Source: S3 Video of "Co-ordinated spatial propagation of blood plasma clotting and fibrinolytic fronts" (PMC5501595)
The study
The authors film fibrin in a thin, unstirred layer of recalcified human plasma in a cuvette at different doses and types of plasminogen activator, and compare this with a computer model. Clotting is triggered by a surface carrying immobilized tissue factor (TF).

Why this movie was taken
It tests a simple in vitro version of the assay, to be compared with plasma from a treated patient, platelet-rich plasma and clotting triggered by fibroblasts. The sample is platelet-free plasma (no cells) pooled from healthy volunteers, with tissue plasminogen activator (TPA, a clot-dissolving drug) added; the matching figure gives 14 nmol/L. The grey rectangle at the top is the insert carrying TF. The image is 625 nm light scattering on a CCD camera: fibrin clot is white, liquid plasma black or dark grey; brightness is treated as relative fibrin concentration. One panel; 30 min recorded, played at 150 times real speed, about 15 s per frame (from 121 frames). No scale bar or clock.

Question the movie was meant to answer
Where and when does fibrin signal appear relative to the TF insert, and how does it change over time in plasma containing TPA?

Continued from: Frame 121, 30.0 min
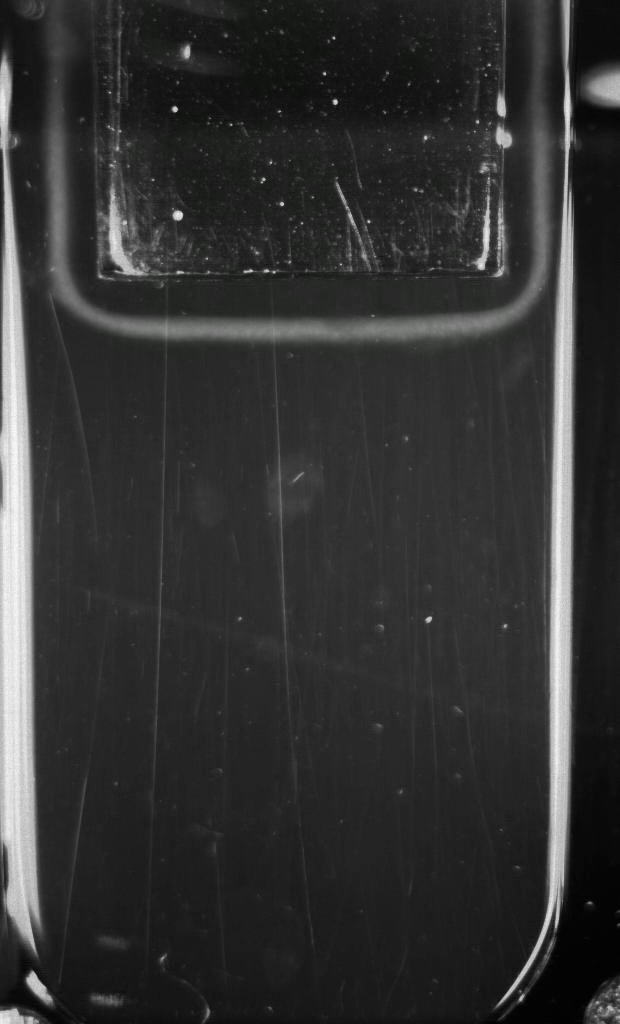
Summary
Two opposing enzyme systems act in this cell-free plasma. Immobilized tissue factor starts thrombin production and fibrin formation; TPA, working best on fibrin, turns plasminogen into plasmin, which digests it. This biochemistry is known from other work; the movie shows only the fibrin.

Plasma was liquid at 0 min. Fibrin appeared at the tissue factor surface at about 0.5 min and spread outward as a continuous layer. The front lost about two-fifths of its early speed by 8 to 12 min, then only about another quarter by 30 min. The early slowing suggests activators leaving the surface while inhibitors remove them; the steadier later advance favours thrombin renewed at the front, perhaps with factor XIa feedback. Fibrin against the insert began to dim at about 12.5 to 13 min while the outer clot still brightened. Plasmin thus cleared the oldest fibrin first: a dark strip was obvious at 17.5 min and nearly at liquid-plasma scatter by 20.2 min. Fibrin then survived as a band that kept moving outward until 30 min and narrowed ever more slowly, probably because thrombin still built its outer edge while plasmin removed its inner edge.

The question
Fibrin appears first against the tissue factor insert, at about 0.5 min, and grows outward beneath it and along its sides (8.2 min). Loss starts at the insert (from about 13 min, clear by 15.5 min) and moves outward, leaving a fibrin-free zone and a detached, outward-moving band (24.0 and 30.0 min). Distant plasma stays mostly liquid, with a few faint, probable small clots.

The movie answers where and when clearly. It answers cause only partly: it has no TPA-free sample of the same plasma. The study's companion movie of patient plasma without activator shows a clot that thickens for 30 min with no loss at the insert, which supports TPA as the cause, although that is different plasma. Scatter gives relative, not absolute, fibrin. Whether lysis finally catches the front is unanswered, because the band persists at 30 min.

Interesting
1. The exposed tissue factor does not visibly restart clotting between 20.2 and 30.0 min. Fibrinogen may be depleted there, inhibitors may have stopped thrombin production, or plasmin may remove new fibrin at once. The cleared zone ends slightly darker than the plasma first there, which would fit depletion but is a very small difference. Fluorescent fibrinogen and a thrombin substrate could separate these, as could adding fresh plasma.

2. Fibrin beneath the insert that is lost from about 19 min onward lasts a nearly constant 13 to 15 min, whatever its distance from the tissue factor. The lysis boundary therefore retraces the earlier clotting front, which favours fibrin age over enzyme spreading from digested fibrin. I am confident of the delay, less so of its cause, or that factor XIa sustains the front. Varying TPA should shift the delay, and blocking factor XIa should slow the front.

3. A needle-like particle far from the insert gains a soft halo by about 8 min, and several other faint spots grow too. The largest halo broadens until 30 min, with a dimmer interior and a patchy rim, while the particle itself stays sharp and its drift nearly stops. These are probably small separate clots lysing from their centres, like the clearer rings in the companion movie of platelet-rich plasma with TPA. My confidence is moderate, because the signal is weak. The trigger is unknown: related assays add the factor XIIa inhibitor corn trypsin inhibitor as standard and still see such clots in some patients' plasma, where factors IXa and XIa with microparticles are implicated (PMC3909194). Blocking factors XIa and IXa, and labelled fibrinogen, would test it.

